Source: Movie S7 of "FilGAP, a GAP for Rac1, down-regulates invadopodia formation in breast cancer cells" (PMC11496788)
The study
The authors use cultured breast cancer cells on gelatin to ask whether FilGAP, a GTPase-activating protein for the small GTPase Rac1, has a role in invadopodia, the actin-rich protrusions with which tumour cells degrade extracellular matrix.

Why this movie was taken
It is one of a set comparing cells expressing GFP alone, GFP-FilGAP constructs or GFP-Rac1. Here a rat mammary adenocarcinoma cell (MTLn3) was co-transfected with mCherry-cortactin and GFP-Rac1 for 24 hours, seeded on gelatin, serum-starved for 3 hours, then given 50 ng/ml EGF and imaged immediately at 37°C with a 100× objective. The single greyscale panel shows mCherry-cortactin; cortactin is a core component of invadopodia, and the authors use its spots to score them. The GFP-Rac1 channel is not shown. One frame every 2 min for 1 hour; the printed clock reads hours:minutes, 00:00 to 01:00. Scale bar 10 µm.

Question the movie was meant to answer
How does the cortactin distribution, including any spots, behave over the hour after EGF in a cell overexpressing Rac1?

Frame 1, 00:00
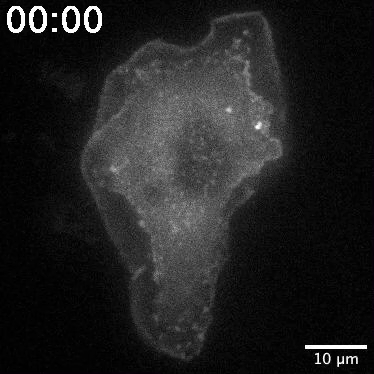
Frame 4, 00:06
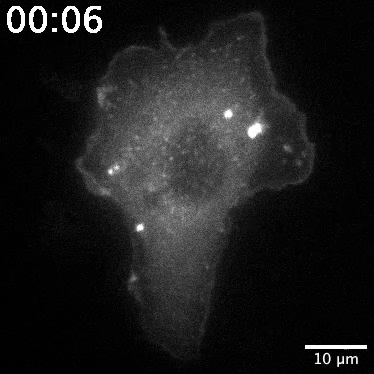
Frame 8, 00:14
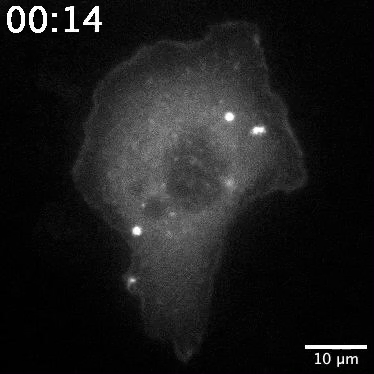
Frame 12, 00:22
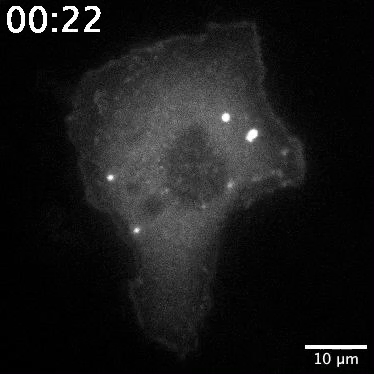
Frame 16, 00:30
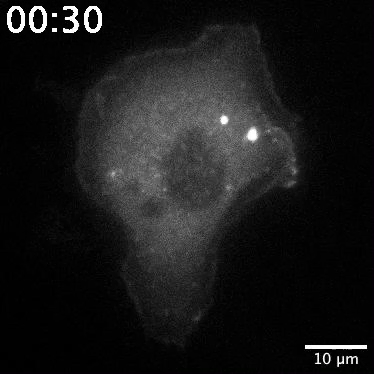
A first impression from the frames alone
Cortactin bursts repeat at remembered places, out of step between sites. Seen: sites dim or vanish for one or more frames and return at nearly the same place. The smaller near-nuclear site does so at 00:28-00:30, the narrow-end site at 00:30-00:32, and the opposite-flank outer site at 00:02-00:06, 00:12 and 00:20 onward. Other sites stay bright meanwhile, which argues against whole-field defocus. Established: invadopodium precursors are usually described as either turning over or being stabilised by Tks5, and cortactin cycles quickly. Inference: the site may be an excitable unit, with a lasting scaffold or matrix pit that supports repeated Arp2/3 bursts. Counting single-frame spots would then mistake a dark phase for disassembly and shorten apparent lifetimes. The GFP-only cell (Movie S4) is also described as having spots that come and go, so Rac1 need not cause it.

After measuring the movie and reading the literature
Some cortactin spots vanish, then reappear nearby
In one breast tumour cell given a growth factor, 6 of 10 sudden losses of bright cortactin spots were followed within ten minutes by a bright spot less than a micrometre away, but the movie cannot show whether the spot was rebuilt, moved or briefly left the imaged plane.

The tests that would settle the cause cannot be run here: the movie has one cortactin channel, one plane and 2-min steps, with no Tks5, F-actin, matrix or height. What follows concerns loss and reappearance only.

In this single cell, 6 of 10 abrupt losses of a strong spot were followed within 10 min by a strong spot 0.45-0.87 µm away, against 0.05 expected at random dark places. Four did not return. The narrow-end site reads 103, 71, 12, 105 around 00:30. The smaller near-nuclear site only dips at 00:28, but vanishes at 00:48 (77, 12, 93), which the first reader missed. The other four returns come from the flank pair, two places about 2 µm apart that sometimes join in a streak, so movement between them is possible. Two isolated sites are thus the cleanest evidence, each with one single-frame gap.

The reader's 'all main sites' is too wide. The large cluster stays bright until one fall at 00:58 and is saturated; another site has one long episode. 'Out of step' is only partly right. Some spots stay bright in every strict gap, but the narrow-end and inner flank sites go dark together at 00:30, and the near-nuclear and narrow-end sites together at 00:48.

Those coincidences matter because an edge-sharpness measure dips at 00:30, 00:38 and 00:48, where it is lowest of the movie. Texture dips only slightly, and dips as much in frames without losses. Light in a wider disc disappears too, against slight widefield defocus, but the paper does not say whether live imaging was confocal. Vertical movement or focus tilt therefore remains a serious rival.

The behaviour is not general. Strict returns were 1 of 12 losses in five other movies, the one being in R175A. A looser test gave an excess in S1 and S8, depended on radius or null in S4 and S6, and gave none in S2. Nothing links recurrence to Rac1.

The source paper counts newly emerging spots; Fig. 4F shows this cell's first 10 min and Fig. 4G the counts. I found no lifetime, trace or rule for returning spots there, and whether counts are inflated cannot be told.

The nearest opened paper measured bouts of about 7 min in invadopodial pushing force and hypothesised core collapse followed by renewed formation; a model reproduces repeated protrusion and retraction. What is left as new is modest: a counted same-place return of cortactin in one MTLn3 cell. I favour a coarse view of that known cycle, at about even odds. Fast z-stacks with Tks5 and F-actin would decide.

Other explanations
1. Single-plane loss by vertical movement or local focus tilt, about 33%. For: one plane; live confocal or widefield not stated; shared gaps at 00:30 and 00:48; edge gradient dips at 00:30 (0.0595; neighbours 0.0619, 0.0622), 00:38 (0.0619; 0.0636, 0.0641) and 00:48 (0.0564, lowest of the movie; 0.0602, 0.0613), with small texture dips too (00:30 0.396; 00:38 0.393; 00:48 0.388). Against: texture is as low or lower at 00:26 (0.376) and 00:34 (0.390) without such losses; the big cluster about 5 µm from the near-nuclear site stays bright; wide-disc light vanishes, though this does not exclude movement in a confocal section.
2. Moving cortactin-coated vesicles, or material passing between the two flank sites, about 14%. For: 4 of 6 strict returns are in that pair; streaks join them at 00:40 and 00:48-00:50. Against: no spot is seen leaving or reaching the two isolated sites, but 2-min sampling could miss it.
3. Bleaching, threshold flicker or repeated frames, about 3%. Against: gaps reach 6-15 from 69-116, recovery is full, frame differences are continuous.

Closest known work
Nearest: PMC7065877 (opened). Invadopodia of UM-SCC-1 cells show bouts of vertical force lasting 7.2±4.1 min and 43 s oscillations (93 invadopodia, 5 cells); the authors hypothesise collapse of the core and a new cycle of formation. Same: repeated activity over minutes. Different: force, another cell line, no live cortactin return test. Left as new: only a counted same-place cortactin return in one EGF-treated MTLn3 cell.
PMC8786978 (opened): model of repeated elongation and retraction, citing experiments; no cortactin traces.
PMC4103095 (keyword passages): automated puncta lifetimes; no same-place recurrence in passages returned.
PMC10006204 (keyword passages): turnover, lifetimes of minutes to hours; no same-place return in passages returned.
PMC10202956 (abstract only): podosome height oscillations.
PMC2171731 and PMC2733743 (ids from memory for MTLn3 precursor papers) were not available, so earlier reports there cannot be excluded.

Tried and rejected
Bleaching; threshold flicker (strict strong-dark-strong test); chance return at random positions, which shows only that returns are local and does not separate a remembered site from a persisting object briefly out of view. Whole-field defocus is unlikely but a focus contribution at 00:30, 00:38 and 00:48 is not rejected. The nearby-ring null was applied only to the looser test. Not tested: regular period (gaps of 1-3 frames are too short), inflation of published counts (scoring rule unknown).

